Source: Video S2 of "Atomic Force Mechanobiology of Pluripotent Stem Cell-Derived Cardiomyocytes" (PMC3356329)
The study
The authors use atomic force microscopy, touching cells with a fine cantilever, to measure mechanical properties of heart muscle cells (cardiomyocytes) made from human induced pluripotent stem cells or human embryonic stem cells, including cells from healthy people and from a patient with dilated cardiomyopathy, and cells given cardiac drugs.

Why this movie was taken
It is part of the basic description of the cells before the force measurements. It shows a cluster of cardiomyocytes differentiated from human embryonic stem cells (the paper uses the H7 line) and kept in culture. No drug or stimulation is mentioned for this movie. It is a single transmitted-light view with no fluorescent marker; the exact optical mode is not stated, and the blue tint is not described as a label. There is no printed clock or scale bar, and frame interval and magnification are not given. Of 121 frames about 72 are distinct, so some are repeats.

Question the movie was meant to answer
What, if anything, do these cells do on their own in culture, and where in the cluster and with what timing?

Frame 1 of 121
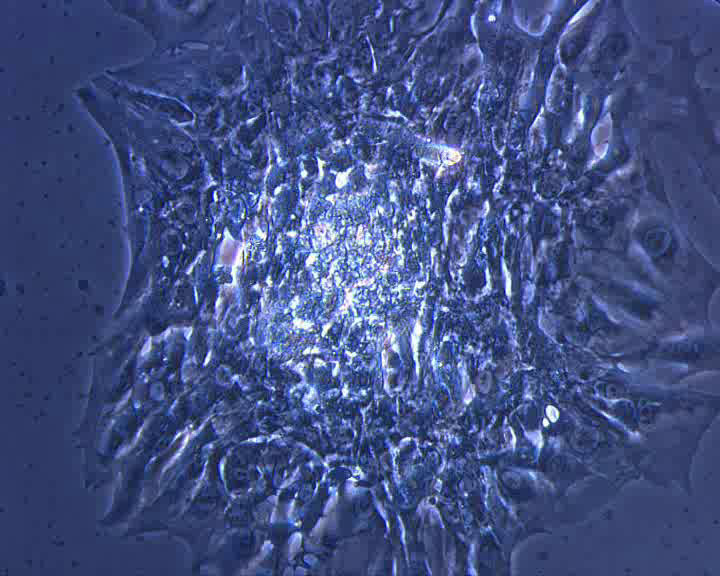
The cluster is a small piece of human heart-like tissue, grown from embryonic stem cells and attached to the dish. Its core is several cells thick, so it scatters light into a bright granular mass where single cells cannot be told apart. Around it the cells thin into a spread skirt of elongated and flattened cells, some with visible nuclei. The concave free edge, strung between anchored corners, suggests a sheet under steady tension, held by actomyosin pulling against adhesions. Without a marker I cannot say which cells are cardiomyocytes; the flat outer ones may well be fibroblast-like, as such cultures are often mixed.

In other work, stem cell-derived cardiomyocytes are immature and often fire spontaneously, through pacemaker currents and calcium cycling by the sarcoplasmic reticulum. Each action potential admits calcium through L-type channels, more is released from stores, and calcium binding to troponin lets myosin pull on actin until the calcium is pumped away. Gap junctions can spread the impulse, so coupled cells shorten almost together.

The movie asks whether this cluster does that unprompted, where, and how regularly. One still cannot show whether the tissue is relaxed or contracted, so this frame serves only as the reference shape.

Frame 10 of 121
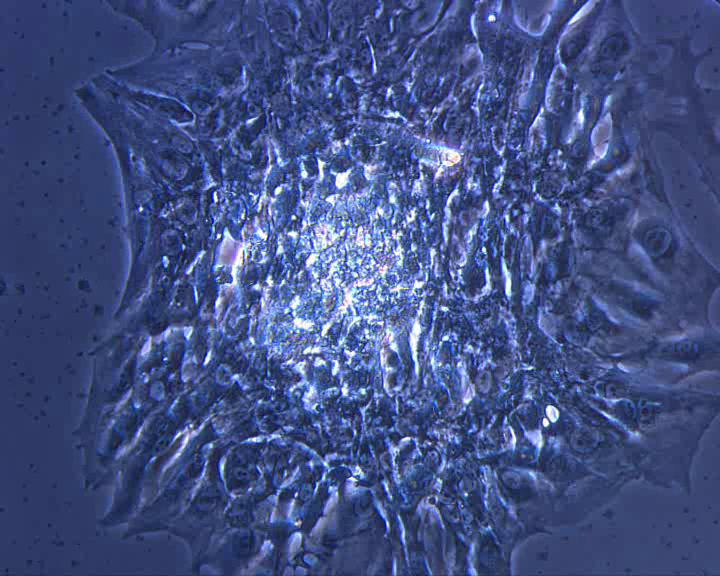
The core of the cluster rests at first and then begins to contract: its granules and cells hold position through frame 9, and by frame 10 the granules around its middle have converged slightly, with about 40% of their peak inward shift. The bright-tipped cell at the upper border and the elongated cells just below the core lean inward too, while the inner skirt has barely started and the far, concave-edged margin stays fixed. The finer detail in the thin outer cells over these frames reflects a sharper image rather than spreading.

Inward movement from every side toward one centre cannot come from a drifting stage and is too abrupt for migration. Probably an action potential has let calcium into coupled core cells and released more from their stores, so that troponin now lets myosin pull, although nothing here reports voltage or calcium. The core moving more than its surroundings suggests that the force arises there and is passed outward through adhesions. The earlier stillness probably was diastole, but with the frame interval unknown it cannot be given a duration. Recoil is still needed to call this a beat.

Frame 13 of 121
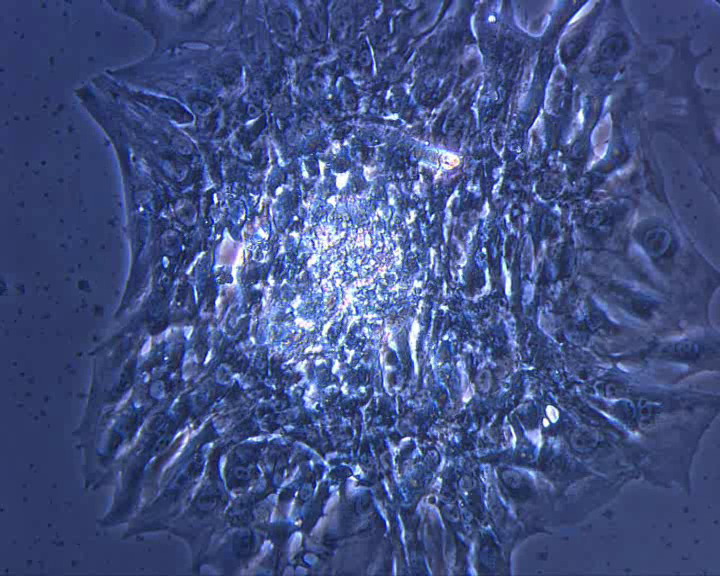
The core completes its contraction: the convergence that began at frame 10 has more than doubled by frame 13, when the core has lost roughly 7% of its projected area. The bright-tipped cell at its upper border makes the longest inward journey, but the lower side moves in as well, with the elongated cells just below the core drawn toward it. The inner skirt is pulled along over a smaller distance, and the large flat cell with a visible nucleus and the far concave edge hardly move, so a drifting stage cannot explain the change.

Shortening this fast, directed inward from all sides, fits a twitch far better than migration or slow actomyosin remodelling. Probably calcium has reached most core sarcomeres, with neighbouring cells coupled by gap junctions or simply dragged along. The gradient, large in the core and fading to nothing at the margin, suggests that the skirt stretches and its outer adhesions bear the load. The cell that moves farthest may just sit on a compliant attachment, so it does not mark the starting site. Recoil and repetition are still needed to establish a beat.

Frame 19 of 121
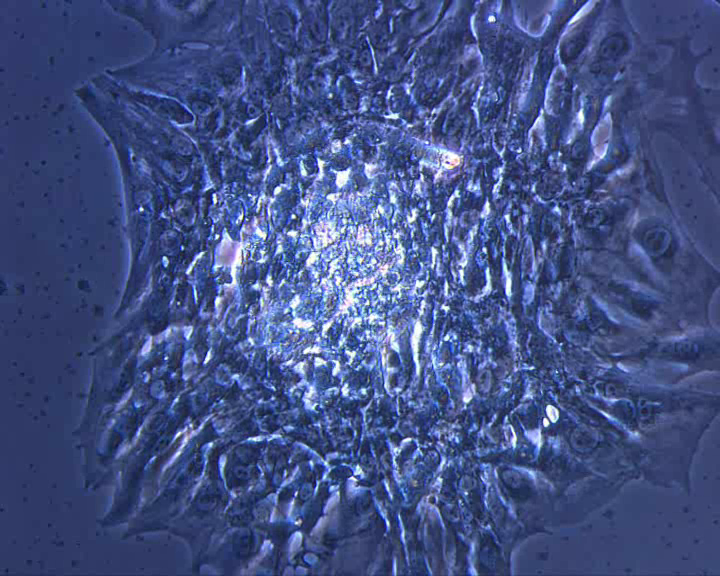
The core relaxes before its surroundings do. It holds its shortened shape only from frame 13 to about frame 16, eases slightly at frame 17, and by frame 19 has lost most of its shortening, while the inner skirt still sits almost as far inward as at the peak. The elongated cells just below the core are back near their resting place, but the bright-tipped cell at its upper border has recoiled only a little. The core granules look more spread, as expected if the mass thins, although focus could add to this. The far edge and the large flat cell with a visible nucleus stay still.

This recoil makes the event a twitch rather than a contracture or migration. Probably SERCA and sodium–calcium exchange have lowered calcium first in the core, so that troponin blocks myosin there. In sheets of other stem cell-derived heart cells, relaxation also starts at the centre and moves outward (PMC7511828). The late surroundings may still be contracting or may recoil slowly as a viscous, adherent layer. Repeated frames blur the exact delay, and a second cycle is needed to show rhythm.

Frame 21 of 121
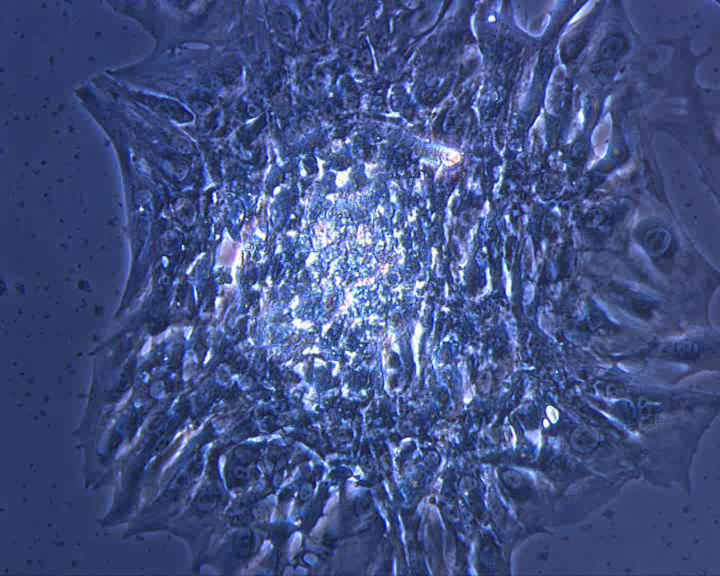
The relaxation has now spread outward from the core to its border. The bright-tipped cell at the upper border makes most of its recoil between frames 19 and 21 and is nearly back in place, and the inner skirt follows but is still partly drawn inward. The core itself has gone slightly past its resting shape: its granules, the elongated cells just below it and the pale cell on its flank sit a little farther out than before the beat.

A core larger than at rest while its surroundings are still pulled in suggests that it is being passively stretched by shortened tissue at and just beyond its border. That would mean that contractile cells are not confined to the core and that those around it clear calcium or detach their crossbridges later; in other sheets a passively stretched centre has been proposed on similar grounds (PMC7511828). Elastic rebound of the core, with a viscous skirt lagging behind, remains possible. Motion alone cannot separate these, and this is still the first contraction cycle, so rhythm remains untested.

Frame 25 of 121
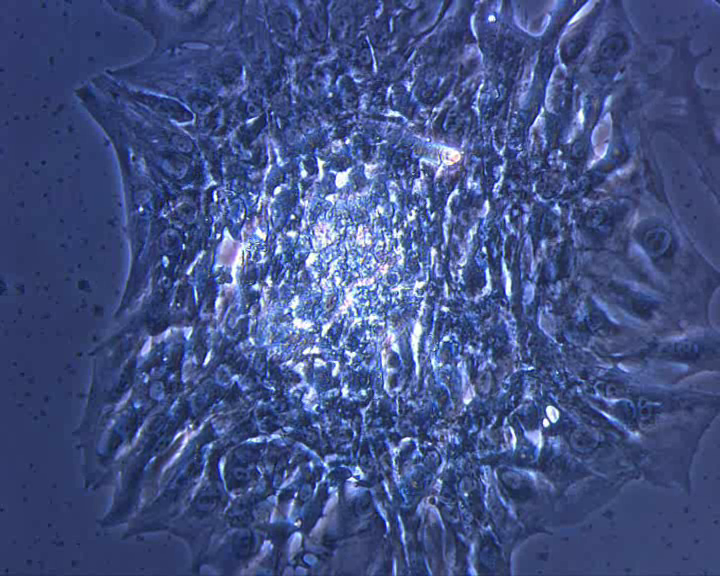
The tissue finishes relaxing between frames 21 and 25 and comes close to rest. The bright-tipped cell at the upper border swings slightly past its resting place by frame 23 and then returns, the core loses its slight extra spread, and the inner skirt gives up the inward shift it still had at frame 21. By frame 25 only a trace of movement is left, and the far edge is unchanged.

The small overshoot and return look like elastic tissue settling once active tension has gone, first in the core and last in the cells around it, with adhesion and stretched matrix setting the final length. That the movement converges on the earlier shape argues against slow drift or migration. Underneath, cytosolic calcium is probably back near its resting level and the sarcoplasmic reticulum reloading, but nothing here reports calcium or voltage. The whole contraction and relaxation took about 15 frames, a span that cannot be put in seconds because the frame interval is unknown. One contraction is still not a rhythm; a second shortening of the same region would be the test.

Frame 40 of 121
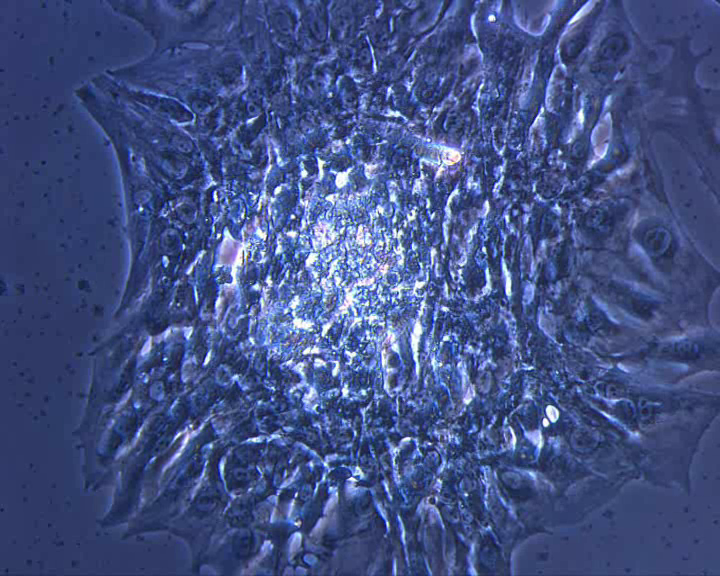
The core stays at rest through frame 40, showing no second shortening: the bright-tipped cell, the core granules, the elongated cells around the core and the anchored skirt all hold position to within flicker. The quiet period since recoil now spans about as many frames as the contraction and relaxation together. Unknown frame timing still prevents that from being turned into a beat rate.

A long pause with no creep argues further against slow remodelling or drift, and shows that the relaxed shape is stable. Probably the coupled cells are in a slow diastolic phase, in which funny current and spontaneous calcium release feeding inward sodium–calcium exchange edge the membrane toward threshold. A slow pacemaker, an irregular one, or a single isolated contraction would all look alike here. If the cluster is rhythmic, its cycle must exceed the 30 frames since the onset at frame 10.

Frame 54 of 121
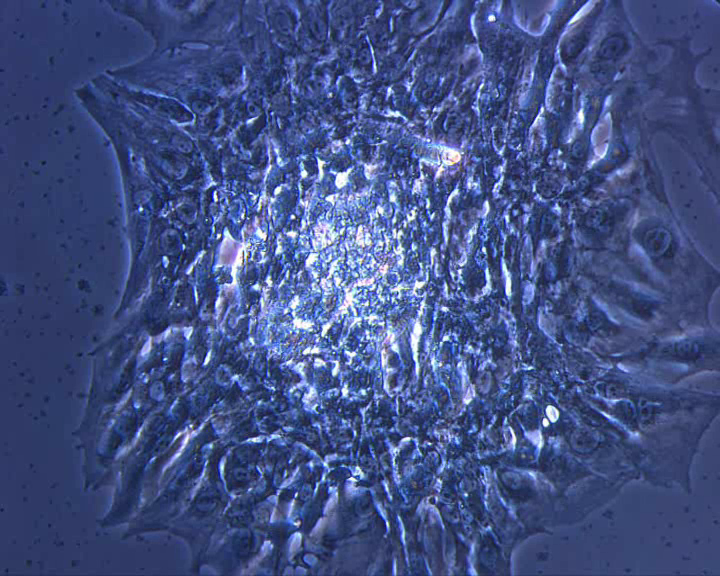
The core rests until frame 53 and then shows the first trace of a second contraction at frame 54. The central granules lean inward by less than a tenth of the first beat's shift, together and toward the same centre, while the bright-tipped cell at the upper border, the elongated cells below and the skirt have scarcely moved.

So small a step would be easy to dismiss as flicker, but a coordinated inward lean over most of the core is unlike anything in the preceding pause. Probably a pacemaker region has reached threshold after a slow diastolic drift and the first calcium is reaching core sarcomeres; neither voltage nor calcium is visible. That the core moves before its surroundings repeats the order seen at frame 10. If this is a true onset, it comes about 44 frames after the first, with no creep in between to suggest that resting tension was rising. The step must grow into a full shortening, and then reverse, before it counts as a second beat.

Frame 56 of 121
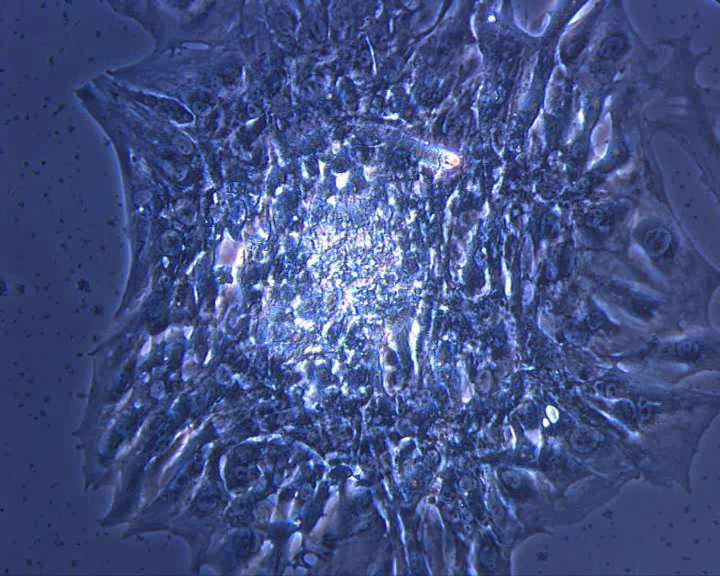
The core contracts a second time: the faint inward lean at frame 54 has become almost full shortening by frame 56. The bright-tipped cell at its upper border shifts inward as it did in the first beat, the core granules converge, and the elongated cells just below move in toward it. The inner skirt follows but has made only about three-quarters of its eventual shift, and the far edge and the large flat cell with a visible nucleus stay put, so stage drift is again unlikely.

A return of the same deformation in the same place, unprompted, makes spontaneous beating much more likely than an isolated contraction. Probably a pacemaker region reached threshold and a new action potential released calcium onto the same sarcomeres. The surroundings lagging the core could reflect later activation or simply the time needed to drag adherent cells. The onsets at frames 10 and 54 lie about 44 frames apart, but one interval cannot show regularity, and the frame interval is unknown, so there is no rate. Recoil is still to come, and the starting site cannot be resolved.

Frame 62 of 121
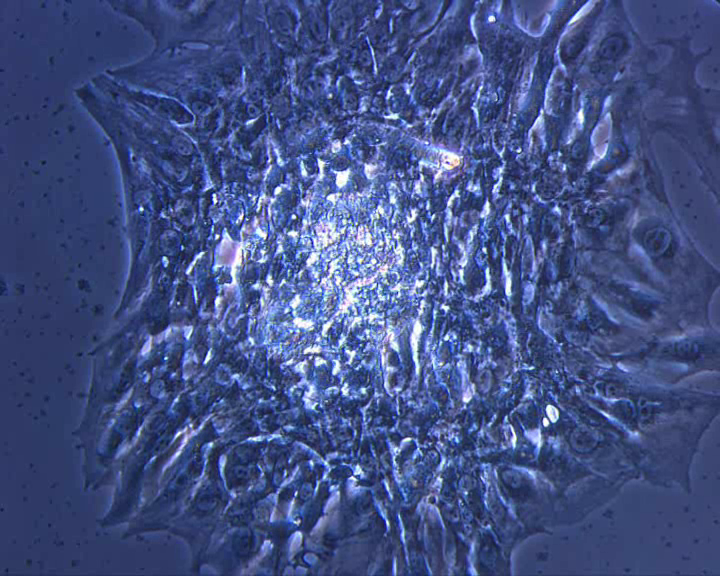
The core has already relaxed most of the way by frame 62, ahead of its surroundings. Shortening peaks at frame 58, eases slightly at frame 60, and by frame 62 only about a third remains in the central core. The elongated cells just below it have returned most of the way, but the bright-tipped cell at the upper border keeps most of its inward shift and the inner skirt is still held almost fully inward.

The same order, core first and border later, appeared in the first beat, so it is a stable property of this tissue. Probably calcium falls and crossbridges detach earlier in the core, while cells around it either keep contracting longer or are slow to recoil against their adhesions. In human embryonic stem cell-derived cardiomyocytes of the same line, most of the calcium transient depends on the sarcoplasmic reticulum pump (PMC2671137), so regional differences in store handling could produce such a delay. Motion alone cannot show calcium. The border has yet to recoil, so the second beat is well on its way to reversing but not complete.

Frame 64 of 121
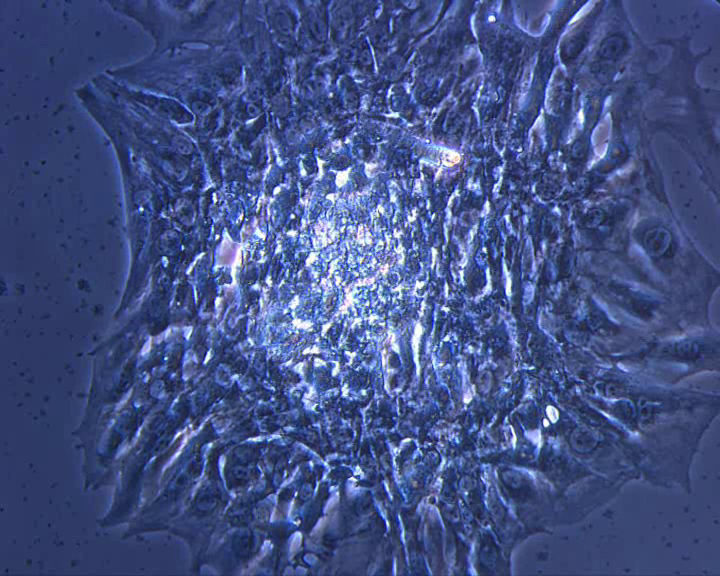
The second relaxation now reaches the border of the core. The bright-tipped cell there makes most of its recoil by frame 64, and the inner skirt begins to ease but is still largely drawn in. The core has finished shortening altogether and sits slightly beyond its resting spread: the central granules, the elongated cells just below and the pale cell on the flank have moved outward past their resting places.

Two contractions, each reversed in the same region and in the same order, make spontaneous beating the best reading and count against a lasting shift in shape. The brief over-expansion of the core also repeats the first beat, as if tissue around it were still shortened and stretching it. Probably crossbridges there detach later than in the core, although a viscous skirt lagging behind an elastic core would look similar. The bright-tipped cell shows the late recoil most clearly because it moves farthest; this suggests a compliant attachment near the late-relaxing tissue rather than a pacemaker site.

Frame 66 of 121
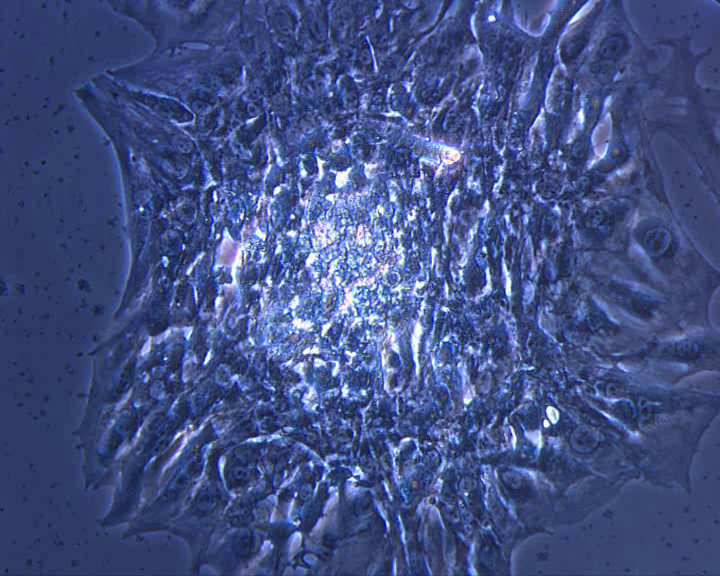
The last part of the second relaxation takes place around the core. By frame 66 the bright-tipped cell at the upper border has swung slightly past its resting place, and the inner skirt has given up most of its inward shift, on the lower side as well as the upper. The core loses part of its slight extra spread, and the far edge stays fixed.

This repeats the stage between frames 21 and 23 of the first beat. A recurring sequence of abrupt shortening, short hold, relaxation from the core outward and a small overshoot points to a reproducible contraction cycle rather than random jostling. The slower return is what one would expect if calcium removal and crossbridge detachment, rather than activation, set the pace, with stretched matrix and neighbouring cells restoring length. The late settling of the surroundings could reflect slower calcium clearance there or slow recoil of adherent cells; its recurrence shows that the feature is stable but does not separate the two. Two beats give only one interval, so regularity still awaits a third.

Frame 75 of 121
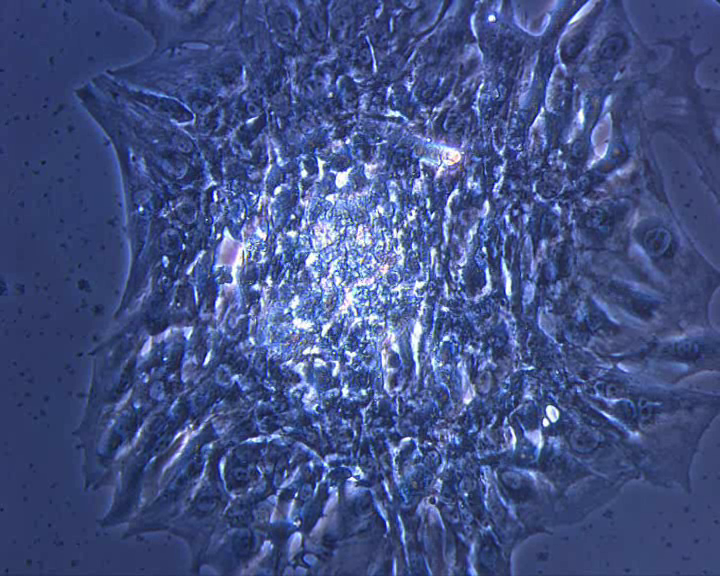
The core is back at rest after its second beat. The bright-tipped cell returns from its slight overshoot and the last inward shift of the skirt fades by about frame 71; from there through frame 75 the granules, the elongated cells and the skirt hold position to within flicker. The first beat settled in the same way between frames 23 and 27, so each contraction seems to return the tissue to a stable resting length, set by passive elasticity and adhesion, rather than leaving it progressively shortened.

Probably most crossbridges are detached, calcium stores are refilled and the pacemaker cells have begun another slow drift toward threshold, but contrast from unlabelled cells reports none of this. If the first interval of about 44 frames is typical, a third contraction would be due near frame 98; an earlier or later one would point to an irregular rhythm, although repeated frames could blur that comparison by a frame or two.

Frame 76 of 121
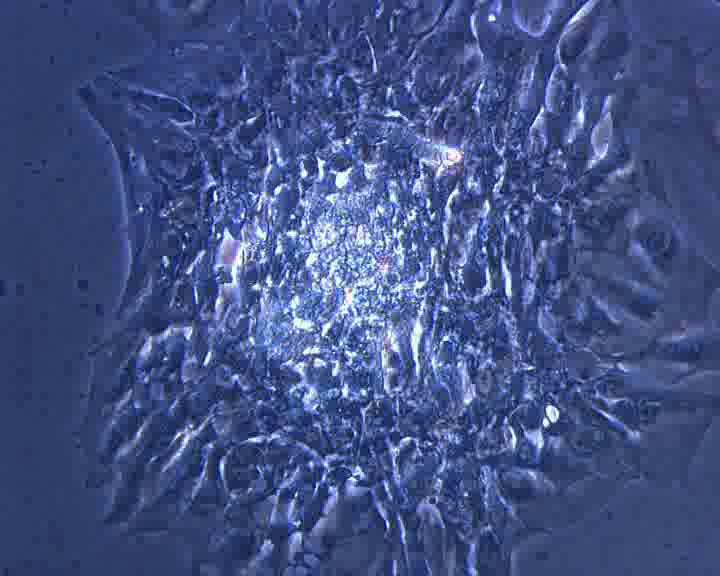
The core is still resting, with no third contraction at frame 76. The bright-tipped cell at its upper border, the elongated cells beside and below the core, and the paired bright rounded bodies in the skirt all keep their positions, whereas both earlier contractions carried the upper-border cell inward. The thin outer lamellae and the nucleus of the large flat cell look fainter only because this frame is more coarsely compressed, so they do not show the skirt retracting or the cells rounding up. For the same reason, the altered texture of the core granules cannot be read as a small twitch.

The tissue is about 22 frames past its second onset, well inside the earlier interval of about 44, so quiet is expected if the cluster beats regularly. Probably the pacemaker cells are still below threshold and passive elasticity is holding the resting length, but this single step adds no test of rhythm.

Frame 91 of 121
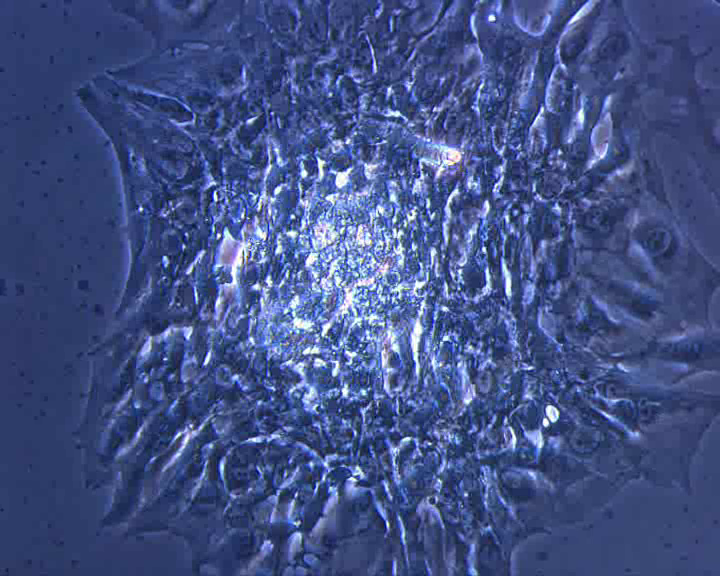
The core stays relaxed through frame 91, with no third contraction: the bright-tipped cell at its upper border, the central granules and the elongated cells below and beside them hold position to within flicker. The nuclei and thin margins of the flat outer cells look clearer only because the image is less compressed, so they are not evidence of spreading, and the anchored edge has not moved.

The tissue is now about 37 frames past its second onset, still short of the earlier interval of about 44. This rules out a markedly early beat the size of the first two, but it does not yet test regularity. The lack of creep again suggests that the tissue holds a steady resting length between beats. Underneath, the pacemaker cells are probably still depolarising toward threshold while calcium in the coupled cells stays low, although nothing here reports voltage or calcium. The next several frames are the real test.

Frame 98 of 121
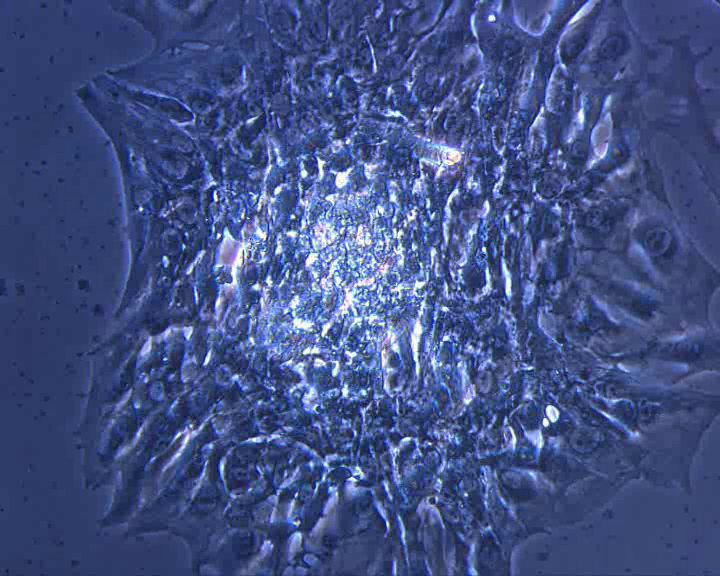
The core is still relaxed at frame 98, with no third contraction yet. The bright-tipped cell at its upper border has not made the inward shift that marked both earlier beats, the central granules show no coordinated lean, and the elongated cells along the core's lower side keep their spacing from it. The anchored skirt also stays in place, and small differences in fine texture are within flicker.

The tissue is now about 44 frames past its second onset, equal to the earlier interval. A regular beat would therefore be due now or in the next frame or so, and its absence here does not count against rhythm. Probably the pacemaker cells are close to threshold, while the coupled cells still hold too little cytosolic calcium to engage crossbridges. No creeping deformation precedes the expected beat, which fits the abrupt onsets seen before, but a silent voltage drift cannot be seen in unlabelled cells.

